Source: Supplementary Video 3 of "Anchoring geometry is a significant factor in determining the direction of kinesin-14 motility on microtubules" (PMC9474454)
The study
The authors make single-headed kinesin-14 motor constructs that differ only in whether they are fixed to a surface by their N- or C-terminus, and test in vitro how they move microtubules. No cells are filmed.

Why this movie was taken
It follows one microtubule in three dimensions on a glass surface coated with Drosophila Ncd (residues 325-700) attached by a C-terminal gelsolin-His tag, with 3 mM ATP at 25 °C. Microtubules are taxol-stabilised pig brain tubulin, labelled with Cy5 and sparsely biotinylated so that a streptavidin quantum dot (525 nm) can bind. A prism splits the light, so the two circles are two views of the same field; comparing the dot's position in the two gives its height as well as x-y. The part labelled "Quantum dot" shows the dot, 0.5 s per frame for about 100 s, played at x20. The part labelled "Microtubule" is a still image of the Cy5 channel. Region 34 × 19 µm; scale bar 2 µm.

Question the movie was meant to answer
How does a dot fixed to the microtubule move over time in the two views, and what does this say about the microtubule's motion?

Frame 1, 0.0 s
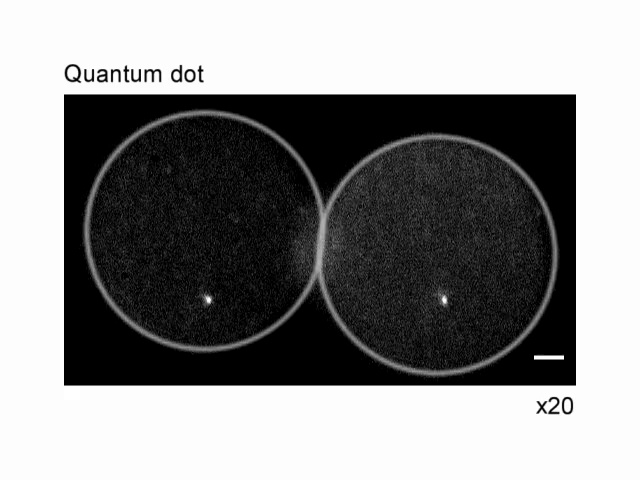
The system is a motility assay built from purified parts: a glass-bound lawn of single-headed Ncd motors, and a taxol-stabilised microtubule they can push along. Each head binds the microtubule, hydrolyses ATP, makes a small conformational stroke and lets go. One head cannot walk alone, so continuous gliding needs many heads taking turns. In other work, Ncd held by its N-terminal neck drives minus-end-directed motion, with a swing of the neck and a sideways component that twists the microtubule. Here the motor is held by its C-terminus instead, so the experiment asks what motion remains when force leaves the head by the other end.

The quantum dot, bound through biotin to the tubulin lattice, reports that motion. Pure sliding would carry it along a smooth path; rotation about the long axis would make it swing sideways and up and down, tracing a helix only tens of nanometres in radius. Height would appear as a relative shift between the two views.

At the start, one compact spot appears in each view, consistent with a single labelled site on one microtubule. The filament itself is invisible in this channel, and one frame cannot yet reveal gliding, rotation or polarity.

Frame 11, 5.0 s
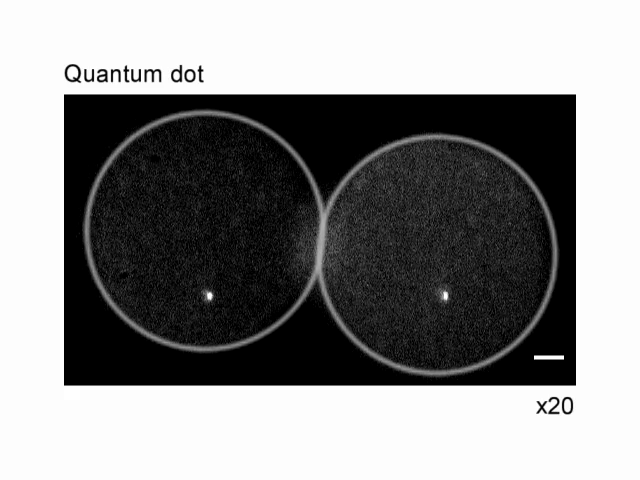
The motors appear to be gliding the microtubule slowly across the glass. The attached quantum dot moves about 0.27 µm in 5 s, roughly 55 nm/s, keeping the same general heading and moving more slowly in the first two seconds or so. A steady heading fits many Ncd heads binding and stroking in turn, so that some probably hold the filament while others detach. It fits less well with a microtubule diffusing on weakly bound heads, which should also move backwards. Stage drift remains possible over so short a path.

The dot also swings about 70 nm to one side, and the spacing of the two views along the path changes by about 40 nm and begins to return. Movement in the plane of the glass would leave that spacing unchanged, so the dot's height is probably changing too. Together this looks like the first part of a turn about the long axis, but an incomplete swing cannot establish rotation. Without marked ends, the direction cannot be assigned to the plus or minus end.

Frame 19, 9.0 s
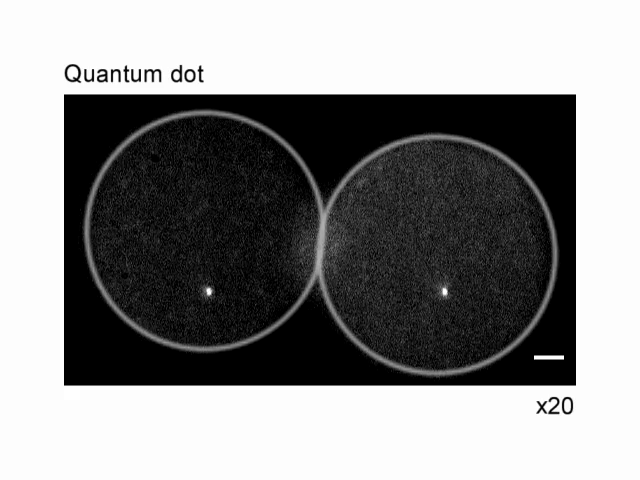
The Ncd lawn keeps the microtubule gliding and appears to be turning it as well. The quantum dot advances another 0.29 µm in 4 s, about 72 nm/s, on nearly the same heading and without a reversal or stall. The filament has now moved about 0.55 µm, so about nine 8-nm tubulin repeats pass the motors each second. This persistence further weakens diffusion as an explanation and suggests that strokes from many heads add along one axis.

The dot reaches the end of its sideways swing at about 6 s and starts back, while the spacing of the two views peaks about a second later. That lag is what a dot carried around the filament should show, because its height is then changing fastest when its sideways position is at an extreme. Roughly half a turn is covered here. In other work, full-length Ncd turns gliding microtubules once every 0.5–2 µm (PMC7244531), so a turn within this path would be comparatively tight.

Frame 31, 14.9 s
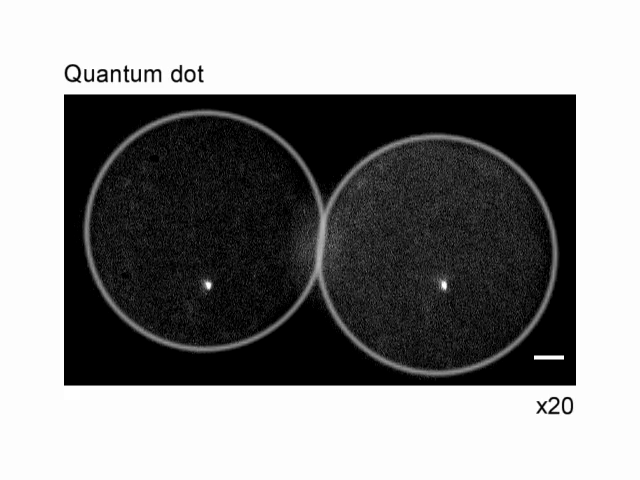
The Ncd heads are now turning the microtubule about its own axis as they push it along, so the motion is a corkscrew. The quantum dot advances about 0.43 µm in 6 s, near 73 nm/s, bringing the total to about 1 µm without a reversal or stall. Over the same interval it completes about one full cycle: it swings some 55 nm from side to side and returns, and the spacing of the two views rises and falls about a quarter cycle later.

An in-plane drift or a bent track would shift both views alike and could not produce that second rhythm. The size also fits, since a quantum dot on a 25-nm-wide microtubule should circle at a radius of about 25–35 nm. The heads must therefore push partly sideways around the tubulin cylinder as well as along it. If each head strokes a few nanometres (a value from other work, not measured here), it probably stays tightly bound for only some tens of milliseconds before it would begin to drag on the filament.

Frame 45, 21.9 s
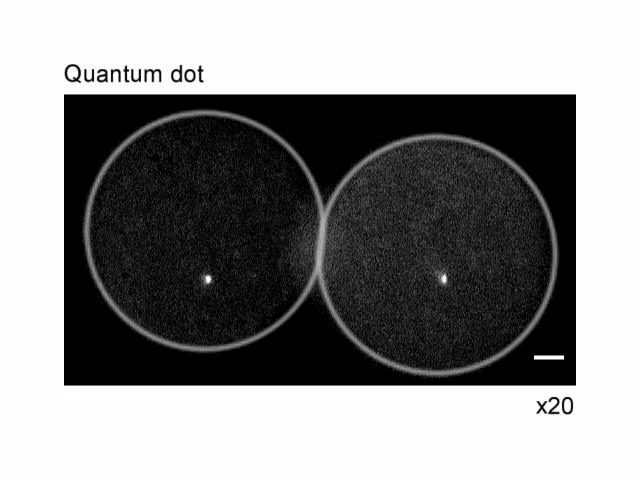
The Ncd lawn keeps the microtubule gliding in the same direction and keeps it turning: the quantum dot advances about 0.4 µm in 7 s, near 57 nm/s, while it completes a little over one and a quarter turns. There is no reversal of either motion. The glide is somewhat slower than before, but the turn now takes less travel, about 0.3 µm against 0.4–0.5 µm for the first one. Over roughly 1.4 µm some of the motors beneath the filament must have been replaced by fresh ones, so neither the push nor the torque seems to depend on one favourable patch of surface.

The dot sways to one side at about 18 s and again at 23 s, in both views, and each time the change in spacing between the views follows about a second later. The repeated order of the two swings means that the filament turns in one sense throughout. Which sense, clockwise or anticlockwise, cannot be read without knowing which view marks height as up.

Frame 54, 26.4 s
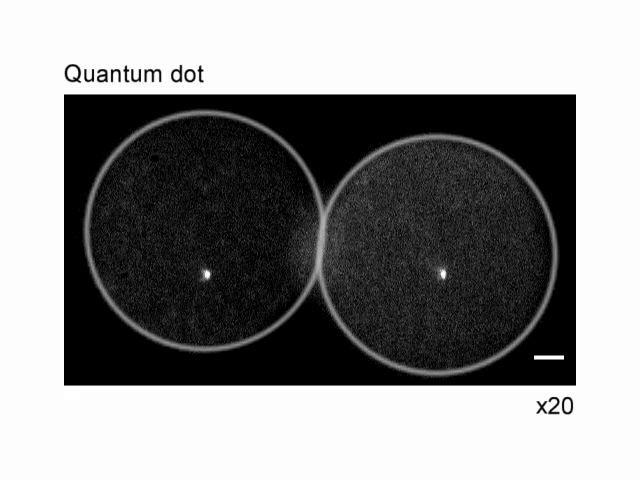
The Ncd heads keep the microtubule corkscrewing on the same heading: the quantum dot advances about 0.33 µm in 4.5 s, roughly 74 nm/s, and completes about one turn, bringing the total travel to about 1.7 µm. It neither stalls nor reverses over this interval.

The dot's sideways swing of about 60 nm appears in both views, and the spacing of the views changes by a similar amount a quarter turn out of step, as expected for a dot riding around the filament. One turn per third of a micrometre is far tighter than the natural supertwist of microtubule protofilaments, which is absent or several micrometres long (about 6 µm for 14-protofilament taxol microtubules, PMC4569553). Heads that merely followed one protofilament could not spin the filament this fast. The stroke itself probably has a sideways component, or each head tends to bind on the same side of the last.

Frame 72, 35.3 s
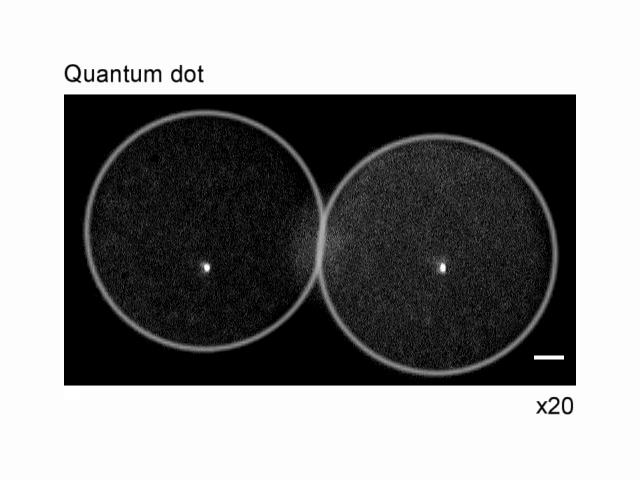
The Ncd lawn still carries the microtubule along the same heading, but both the glide and the spin nearly halt partway through. The quantum dot covers about 0.33 µm by 31 s, near the earlier 70 nm/s, then only about 0.1 µm in the next 4 s, roughly 27 nm/s and slowest near 34 s. In the faster part it completes about one turn in 5.5 s; in the slow spell it turns by only about a fifth. It does not reverse, and total travel is about 2.1 µm. That the two slow together suggests that the same heads drive both, with torque coupled to forward stroke, and it argues against drift, which has no reason to stop the spin.

A local cause is more likely than ATP running out, since 3 mM is ample for this short assay. The filament may be meeting fewer active heads, or heads that release slowly and act as a brake. The dot rubbing on the glass is also possible, but it has passed the same orientation in earlier turns without stalling.

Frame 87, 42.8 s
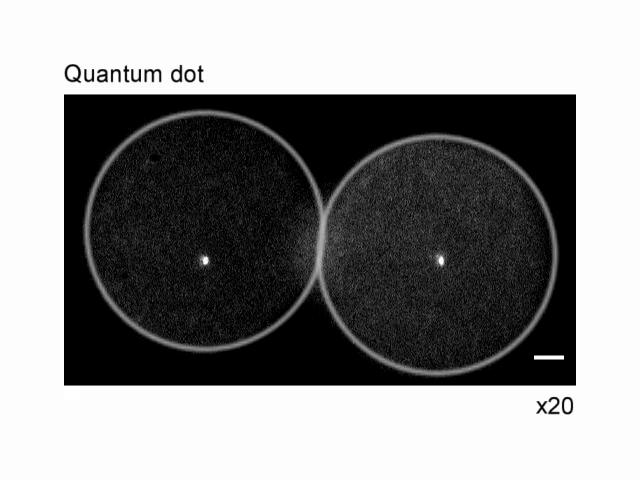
The Ncd lawn has brought the microtubule back to its earlier pace in both motions: the quantum dot advances about 0.49 µm in 7.5 s, near 65 nm/s, and completes about one and a quarter turns without reversing, for a total of about 2.6 µm. The slow spell before 35 s was therefore temporary, which argues against failing ATP or lasting motor damage. It fits a passing hindrance, such as a few slow-releasing heads that let go or a sparse patch the filament crossed. The spin resumes in the same sense, so the hindrance did not reset or reverse the torque.

The dot also ends up about 100 nm to one side. Its turning alone carries it only about 55–60 nm across, so part of this shift must come from the filament's path leading slightly to that side. The spacing of the two views keeps oscillating a quarter turn behind the sideways swing.

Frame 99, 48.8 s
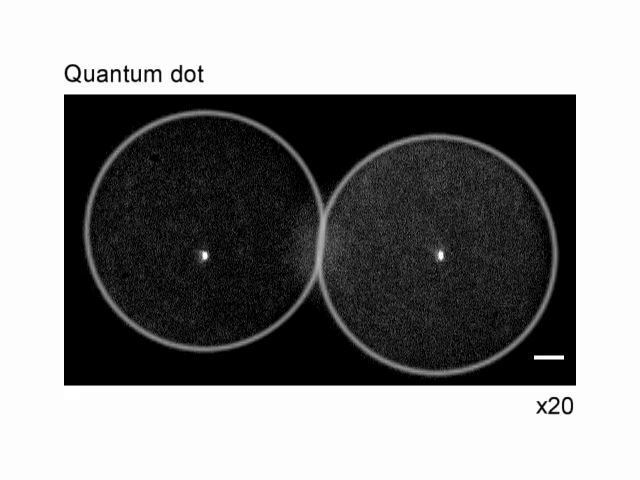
The Ncd lawn keeps the microtubule corkscrewing on the same heading: the quantum dot advances about 0.33 µm in 6 s, near 55 nm/s, bringing the total to just under 3 µm, and completes about one more turn. The advance shows no stall or reversal, so the slow spell before 35 s has not recurred and enough heads still seem to share the work.

The dot loses about 40% of its brightness in both views around 44–46 s and then recovers, while its travel and its turning continue. Because both views carry light from the same dot, the change is probably in its emission, most simply the blinking typical of single quantum dots, partly averaged within each exposure. The dimming occurs in this one turn and not in the turns before it, so the dot's changing height is not its likely cause.

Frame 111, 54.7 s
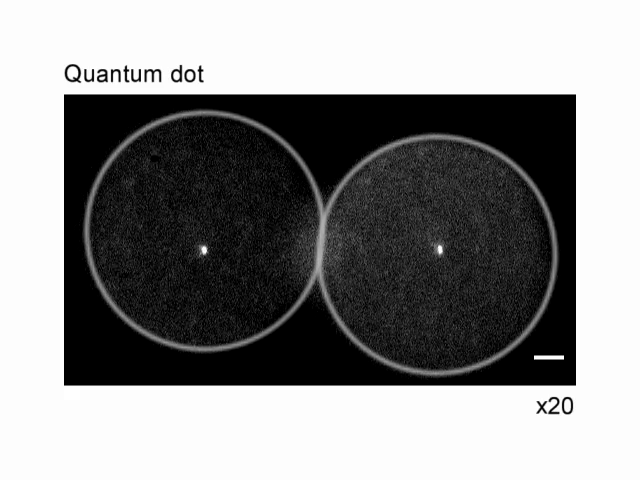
The Ncd heads carry the microtubule on at the same slow pace: the quantum dot advances about 0.39 µm in 6 s, near 65 nm/s, without a stall or reversal, for a total of about 3.3 µm. The filament has stayed on the surface throughout, as the still-compact dot shows. For single heads that release after each stroke, this probably means that enough of them are bound at any moment to tether the filament as well as push it.

The tether does not stop it rolling: the dot goes through one further turn, swinging about 50 nm across while the spacing of the views follows a quarter turn later. At roughly 0.33 µm per turn, a filament of 13 protofilaments shifts by one protofilament for about every 25 nm of travel, or three tubulin repeats. The sideways part of the motion is therefore small beside the forward part, at about 13° to the axis on the lattice surface.

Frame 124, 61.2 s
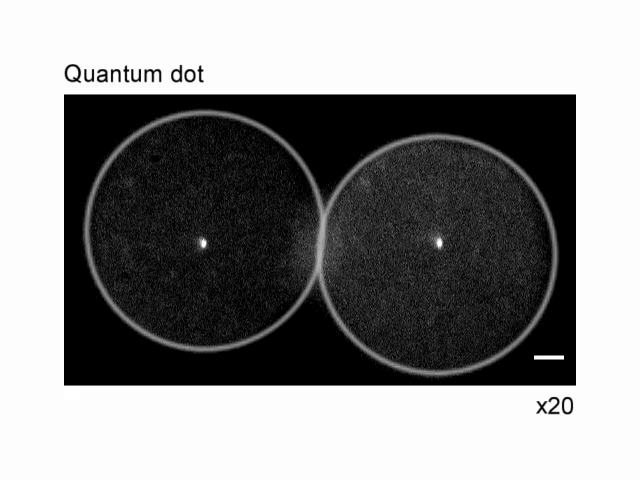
The Ncd heads keep driving the microtubule along the same heading: the quantum dot advances about 0.45 µm in 6.5 s, near 70 nm/s, without a stall or reversal. Total travel is about 3.8 µm, averaging just over 60 nm/s despite the slow spell before 35 s.

The track probably sets this constant direction. Motors attached by flexible tags should lie at random angles on the glass, but tubulin subunits all point the same way along a microtubule, so each head must turn to fit the lattice before it binds. Strokes from differently placed motors then add along one axis, and the filament's stiffness helps keep its path nearly straight.

The same argument explains the steady torque. The filament turns about one and a fifth times here, always in the same sense, because the lattice is chiral and gives every head the same sideways bias. The sideways shift at 58–59 s is part of one of these turns and is matched by a change in the spacing of the views.

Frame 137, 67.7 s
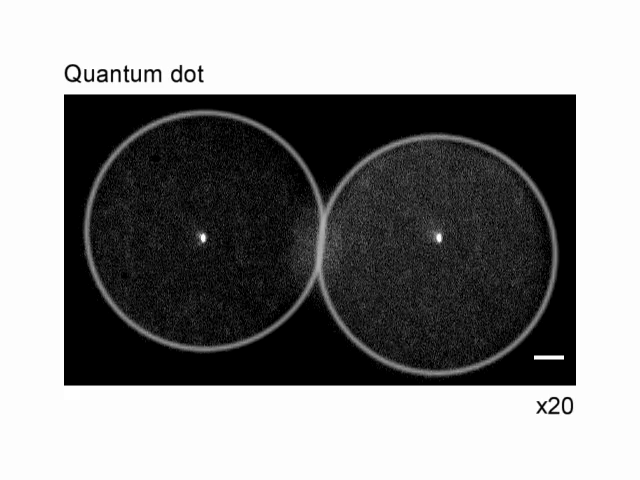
The Ncd lawn goes on gliding the microtubule on the same heading: the quantum dot advances about 0.36 µm in 6.5 s, near 55 nm/s, without a stall or reversal, for a total of about 4.1 µm, and completes about one and a fifth turns.

This long run bears on how the head transmits force. In N-terminally held kinesin-14, the neck is thought to swing as a lever between head and anchor. Here the neck's far end is free, so its swing cannot pull directly on the glass. The push therefore probably leaves through the C-terminal side, for example as a tilt of the bound head or a rearrangement of the segment leading to the tag. In a crystal structure of mutant Ncd, the C-terminal residues dock on the motor core much like the neck linker of plus-end kinesins (PMC2906495), which makes the second idea plausible. Such a stroke could point toward either microtubule end, and this unmarked filament cannot show which.

The continued turning means that this C-terminal route carries torque as well as push.

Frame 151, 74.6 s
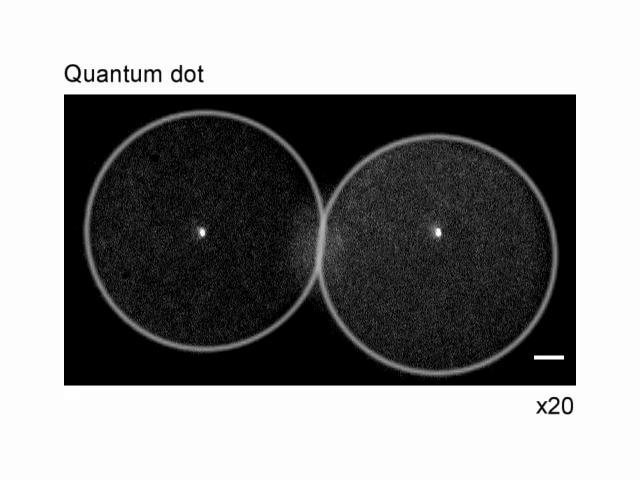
The Ncd heads keep the microtubule corkscrewing on the same heading, a little more slowly: the quantum dot advances about 0.36 µm in 7 s, near 50 nm/s, and turns a little more than once, without a stall or reversal, for a total of about 4.5 µm.

Two-headed wild-type Ncd glides microtubules at about 170 nm/s in other work (PMC2906495), so this pace is slow by that standard. It does not follow that losing the neck as an anchored lever makes single heads slow. In the study's companion movie, single-headed Ncd held by its N-terminus moves its microtubule more than ten times more slowly than Ncd held by its C-terminus. When many heads share a filament, gliding speed is set roughly by stroke length divided by the time each head stays strongly bound. A single N-terminal neck, without a partner strand to stiffen it into a coiled coil, may be a poor lever, while the C-terminal side gives the head a more effective anchor; dot position alone cannot test this.

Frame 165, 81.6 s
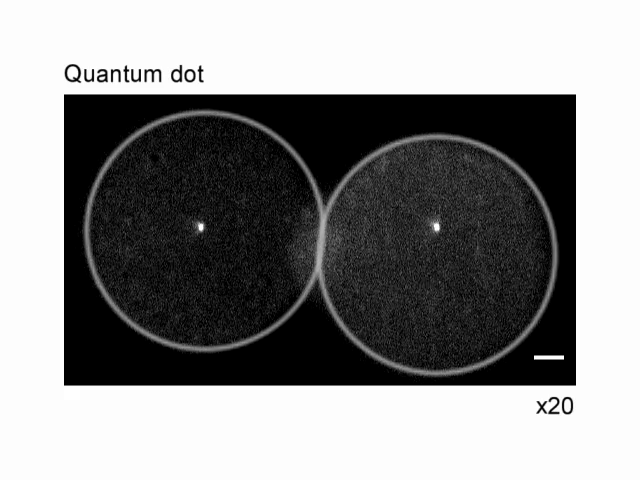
The Ncd heads keep the microtubule moving on the same heading, still at a reduced pace: the quantum dot advances about 0.37 µm in 7 s, near 54 nm/s, without a stall or reversal, for a total of about 4.9 µm. The last three intervals have run at 50–55 nm/s, against nearer 70 between 55 and 61 s. The filament nevertheless turns about 1.3 times here, so each turn takes slightly less travel and the spin has not slowed with the glide.

Water is an unlikely brake: at this speed, viscous drag on a microtubule a few micrometres long should be only femtonewtons, far below the piconewton scale of motor forces. The cause is more probably heads that stay bound after their stroke, including any damaged by illumination, or contact with the glass. In other work a denser Ncd lawn slowed gliding while the rate of turning held constant (PMC7244531), so a locally crowded patch would also fit.

The dot ends about 100 nm to one side, more than its turning explains, so the path itself is probably slightly oblique.

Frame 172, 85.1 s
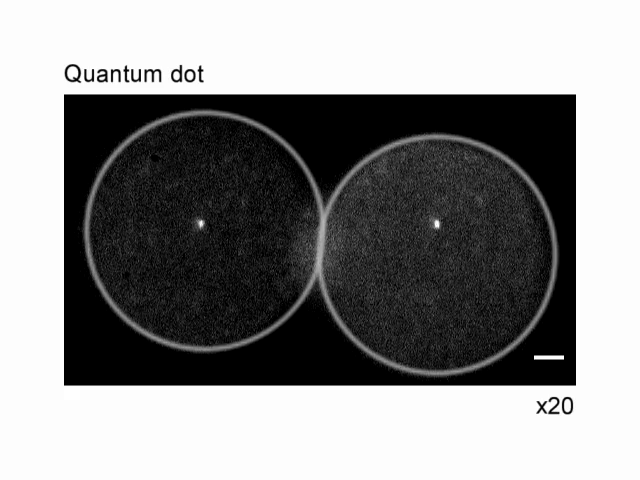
The Ncd heads pull the microtubule along the same heading, a little faster again: the quantum dot advances about 0.2 µm in 3.5 s, near 60 nm/s, without reversing, for a total of about 5.1 µm, and covers about three quarters of a turn. The slowing of the preceding intervals is thus not deepening, which speaks against a growing brake from light-damaged heads. Short-term speed probably varies as different heads bind and release along the way.

With 3 mM ATP, an empty head should not wait long for nucleotide, so the slow pace more likely reflects later steps in the head's cycle or a short stroke than a shortage of fuel.

The dot dims by about a quarter in both views by 85 s, probably through fluctuating emission. Its turning goes on through the dimming, with the sideways swing followed as before by the change in spacing between the views.

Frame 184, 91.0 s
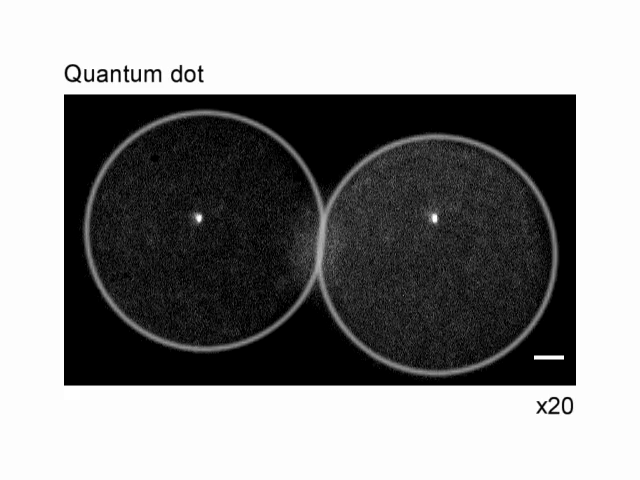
The Ncd heads keep the microtubule gliding and turning at its usual pace: the quantum dot advances about 0.41 µm in 6 s, near 70 nm/s, fairly evenly and without a stall or reversal, for a total of about 5.5 µm, and completes about one and a quarter turns. This further weakens the idea of a progressive brake.

The dot also moves about 150 nm sideways, some 100 nm of it in the last two seconds and to the same side in both views. The turn it is making accounts for about 60–70 nm of this, because it passes from one extreme of its swing to the other; the rest is more than a dot circling a 25-nm microtubule should show. In gliding assays generally, the free leading tip jitters until the next motor catches it, and the rest of the filament follows that path; a slight change of heading set this way is plausible here, though drift could look similar.

The dot has brightened again, in keeping with fluctuating emission.

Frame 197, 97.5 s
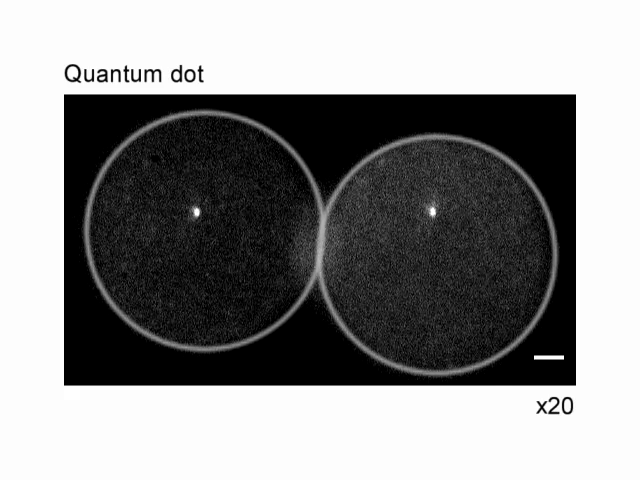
The Ncd heads keep the microtubule corkscrewing at its usual pace: the quantum dot advances about 0.44 µm in 6.5 s, near 68 nm/s, without reversal. Total travel is about 5.9 µm, averaging just over 60 nm/s. That is some 740 tubulin repeats, far beyond the reach of one anchored head, so successive motors must have taken over.

The dot holds its sideways position until about 95 s, then shifts by roughly 120 nm as it advances, in both views. About half of this is the swing of its latest turn, and the rest probably reflects a slightly curved or oblique track, so "the same heading" holds only approximately.

The filament has now turned about 17 times, always in one sense, or roughly once per 0.33 µm and per 5–6 s. This is tighter than the 0.5–2 µm per turn reported for full-length Ncd gliding microtubules (PMC7244531), as if the C-terminally held heads push relatively more to the side, though motor density also alters the pitch.

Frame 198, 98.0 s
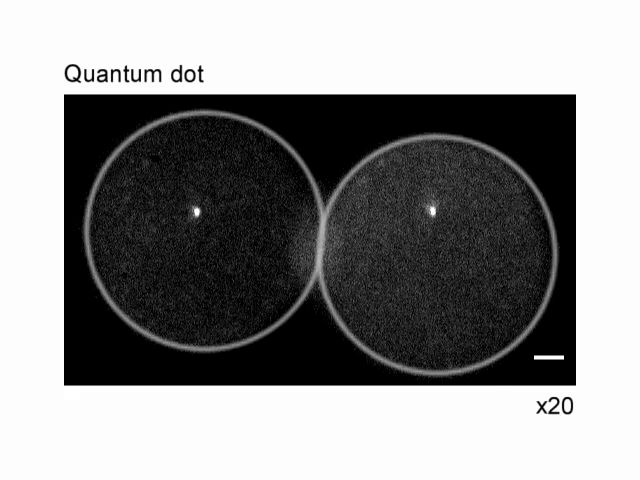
The microtubule moves on by about 30 nm over this single 0.5 s exposure step, or roughly four tubulin repeats, which is what gliding at the average 60 nm/s predicts. The Ncd heads therefore show no pause here. The advance is unequal in the two views, about 17 nm in one and 40 nm in the other, and it continues a trend of the preceding exposures, so the dot is still changing height as the filament rolls.

This short step shows the limit of the record. If each head strokes only a few nanometres, several strokes, probably from different heads, blur into each exposure. What is seen from one exposure to the next is the summed work of the lawn, not individual motor strokes.

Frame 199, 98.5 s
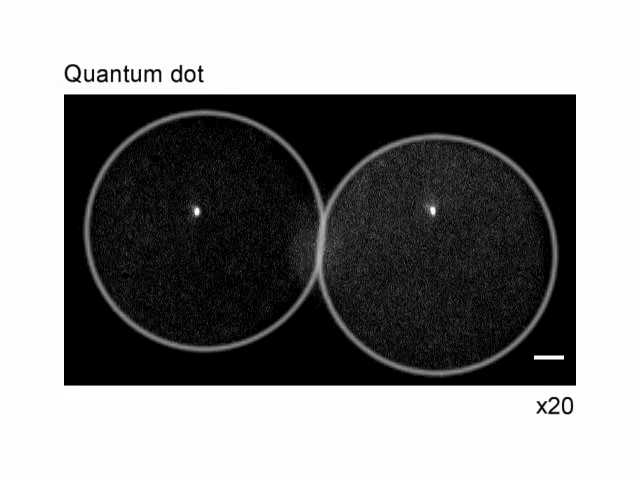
The microtubule advances by about 27 nm in this 0.5 s step, by nearly the same amount in both views, so the Ncd heads are still gliding it at close to the average 60 nm/s. No pause is visible.

So small and regular a step says something about attachment. A free microtubule a few micrometres long should diffuse several hundred nanometres along its axis in half a second, so this one is being held while it is moved. Strongly bound Ncd heads are the likely tether, consistent with several heads engaged at once. The spacing of the two views hardly changes, as it should briefly whenever the dot passes the top or bottom of its circle, so one step does not mean that turning has stopped. The image has begun to darken, which makes this a less secure reading than the earlier ones.

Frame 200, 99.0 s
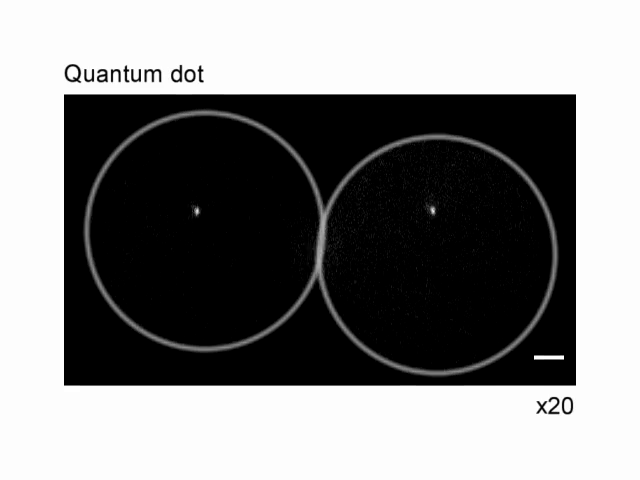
The microtubule shows almost no further movement in this step: the quantum dot advances by less than about 15 nm in either view, against some 30 nm expected at the average glide. A short pause on tightly bound heads is possible, but the evidence is weak, because the dot and the surrounding background dim together in both views and the position is less certain.

Blinking would darken only the dot, so this is probably a change in illumination or display, perhaps a fade at the end of the recording, and says nothing about height or motor activity. The overall reading stands: about 6 µm of one-way gliding, during which the Ncd heads also turned the microtubule about its axis some 17 times.

